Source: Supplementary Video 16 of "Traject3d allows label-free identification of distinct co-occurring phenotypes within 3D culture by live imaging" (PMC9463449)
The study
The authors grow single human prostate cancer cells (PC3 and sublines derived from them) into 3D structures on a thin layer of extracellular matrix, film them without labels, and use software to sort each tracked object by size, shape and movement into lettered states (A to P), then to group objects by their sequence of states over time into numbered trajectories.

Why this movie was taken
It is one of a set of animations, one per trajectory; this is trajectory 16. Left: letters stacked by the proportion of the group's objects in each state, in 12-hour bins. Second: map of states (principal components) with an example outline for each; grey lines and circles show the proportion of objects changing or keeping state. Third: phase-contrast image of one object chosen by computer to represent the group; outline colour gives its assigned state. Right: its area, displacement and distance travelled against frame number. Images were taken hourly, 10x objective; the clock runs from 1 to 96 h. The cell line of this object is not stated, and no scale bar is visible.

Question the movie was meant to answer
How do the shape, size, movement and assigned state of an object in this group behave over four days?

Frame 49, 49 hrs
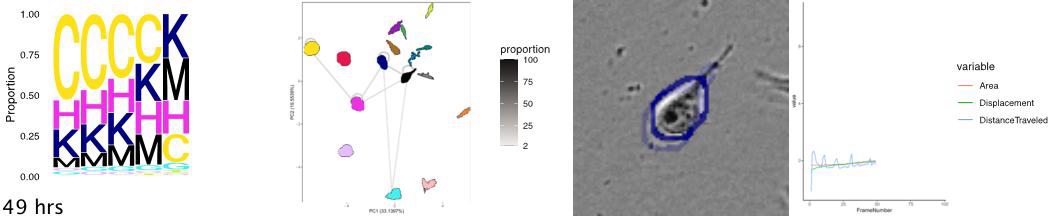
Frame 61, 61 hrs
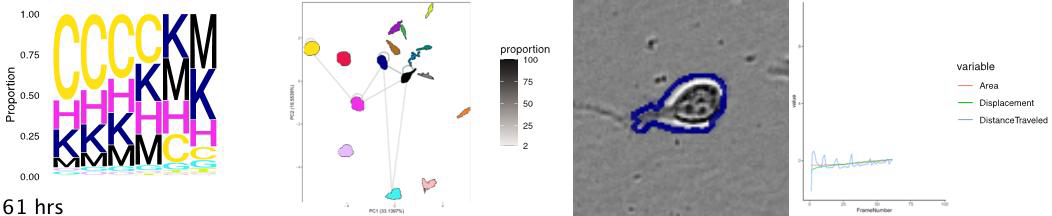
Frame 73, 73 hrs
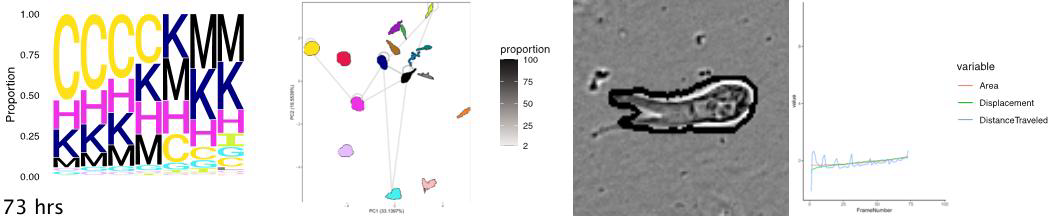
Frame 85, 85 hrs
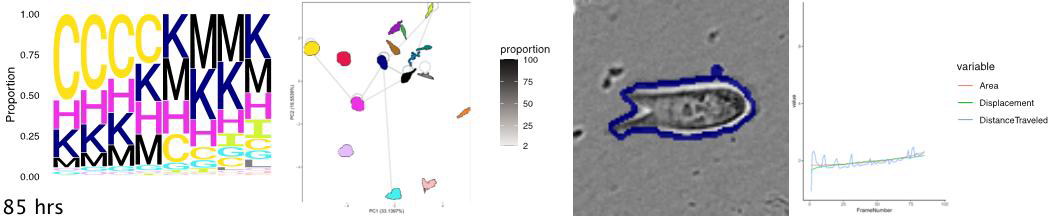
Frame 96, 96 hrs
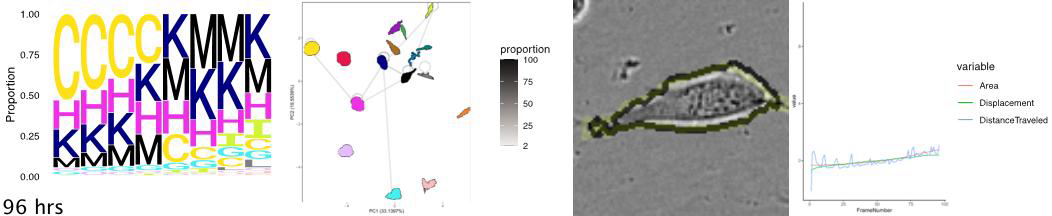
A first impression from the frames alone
An enlarged, elongated object becomes one sphere and respreads within hours without a resolved second daughter. Seen: the object is a thick, tapered body at 87-90 h. My notes record a smooth sphere at 91 h and a still-round form at 92 h. It is drawn out again by 93 h, where a faint rounder outline from the previous hour is blended in, and tapers at both ends by 96 h. The notes estimate the sphere to be about a third wider than the early one, so more than twice the volume if both are spheres. Established knowledge: mitotic cells round up and usually leave two daughters; partial adhesion loss can also round interphase cells. Inference: cytokinesis failure, mitotic slippage or transient detachment of one large cell would all fit, and the first two would raise ploidy. Two daughters that stay pressed together are not excluded.

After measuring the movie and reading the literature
Large single cell rounds and respreads, undivided?
In one film of one cell, a prostate cancer cell that had grown for 90 hours with no division seen became a large ball for two hourly frames and stretched out again with no second cell visible; a failed division, two daughters pressed together and a brief loss of grip all remain possible.

What could not be tested comes first. The movie has no DNA or membrane marker, one frame per hour, and ends four hours after the event. Mitosis, its failure and any rise in ploidy are therefore inferred, from one event in one object.

The shape change itself is real. The object looks like one cell: round until about 43 h, then sending out processes, then spreading into a thick tapered body, with no division in the frames viewed. Between 90 and 91 h it becomes a smooth sphere, is still round at 92 h, and is drawn out by 93 h. Axes go from 120 x 52 px to 63 x 61 and back to 131 x 51, and projected area returns to its earlier value. The film blends consecutive frames, but subtracting the blend leaves the sphere and the single respread body. The sphere is about 1.3-1.5 times as wide as the early cell, or about 2.2-3.5 times the volume if both are spheres. Absolute size, about 34-41 um, rests on a figure bar or an assumed pixel.

What it means is close to even. Rounding and respreading of an enlarged cell fit a mitosis without a split, and no border is seen by eye in 4 of 4 later frames. But my border measurement fails as a test. The same lone cell scored 0.16-0.56 before rounding, overlapping multi-cell clusters at 0.34-1.05, and the multicellular spindle of Video 7 scored zero in 8 of 16 frames. There, a rounded cell clear at 28 h is followed by frames with no border. Fading of the nucleolus-like body is weakly supported, since the score ranges overlap. I put failed cytokinesis or slippage at 40%, ordinary unresolved division at 38%, adhesion loss at 19%, artefact or fusion at 3%.

It repeats in 0 of 5 movies, sampled, but those form multicellular structures and are a weak comparison.

Fig. 6f shows this object at 84 and 96 h and so skips the event. The searched text mentions individual or dual spindle cells under combined drugs but not failed division. Supplementary Fig. 10 ends at 76 h. Supplementary Figs 9, 11, 12 and 17 were not viewed as images.

Failed cytokinesis in spheroids of other lines is published (PMC5438690), as are enlarged non-dividing PC3 cells (PMC10338627). At most this is one more case of a known kind. Its use is a caution: the computer-chosen example of this trajectory seems to be one large cell for most of the film.

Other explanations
1. Ordinary mitosis, two daughters pressed in one spindle, border unresolved: about 38%. For: it is the commonest outcome of mitotic rounding; in Video 7 a rounded cell clear at 28 h is followed at 29-30 h by frames with no border, and 8 of 16 measured frames score zero; two-ended taper at 94-96 h could hold two nuclei. Against: this object is drawn larger than that in Video 7, and no furrow or border is seen in 4 of 4 frames.
2. Transient adhesion loss and rounding of an interphase cell: about 19%. For: abrupt rounding, fast respreading, no mitotic marker. Against: smooth sphere without the former nucleolus-like body (weak); background unchanged by eye; no synchronous rounding in five other movies, which may be other wells.
3. Defocus, blending or tracking error: about 2%; the event survives blend subtraction.
4. Fusion of two cells: about 1%; no neighbour seen to merge.

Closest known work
Nearest: PMC5438690 (opened in part). In spheroids of TSA/pc, Hek293 and HeLa cells cytokinesis fails, a single round cell results, and about 24-28% of surface cells are binucleate. Same: failed division in 3D culture. Differs: markers, minute-scale imaging, other lines, inside spheroids. Left as new: at most one unlabelled lone PC3-derived spindle cell on matrix, with the failure unproven.
PMC10338627 (opened in part): cisplatin-treated PC3 cells enlarge, do not divide and have raised DNA content; low numbers exist untreated. Differs: drug, 2D, described as endoreplication without mitosis.
PMC6873561 (opened in part): PC3 time-lapse from rounding to two daughters, every 10-15 min. Differs: 2D, PI3K-C2beta knockdown.
PMC9957731 (abstract only): karyokinesis without cytokinesis and endomitosis in ovarian carcinoma organoids.
PMC6721694 (abstract only): heat-stressed cancer cells made polyploid by slippage, failed cytokinesis or fusion.

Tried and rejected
Blending as the cause (subtracted; event remains). Focus loss and track swap (debris and ghost outline, by eye). Ridge score as proof of one cell: rejected, since it overlaps between the known lone cell (0.16-0.56) and clusters (0.34-1.05), and the Video 7 control reads zero in 8 of 16 frames, though at a smaller display scale and different settings. Dark-blob score: weak, overlapping drop. Edge fit at 30 h and blend at 95 h failed and are not used. Segmentation failed at 59, 66-73, 84 and 96 h and was poor at 3 and 51 h. Synchronous disturbance: not seen in sampled frames of five movies, wells unknown.

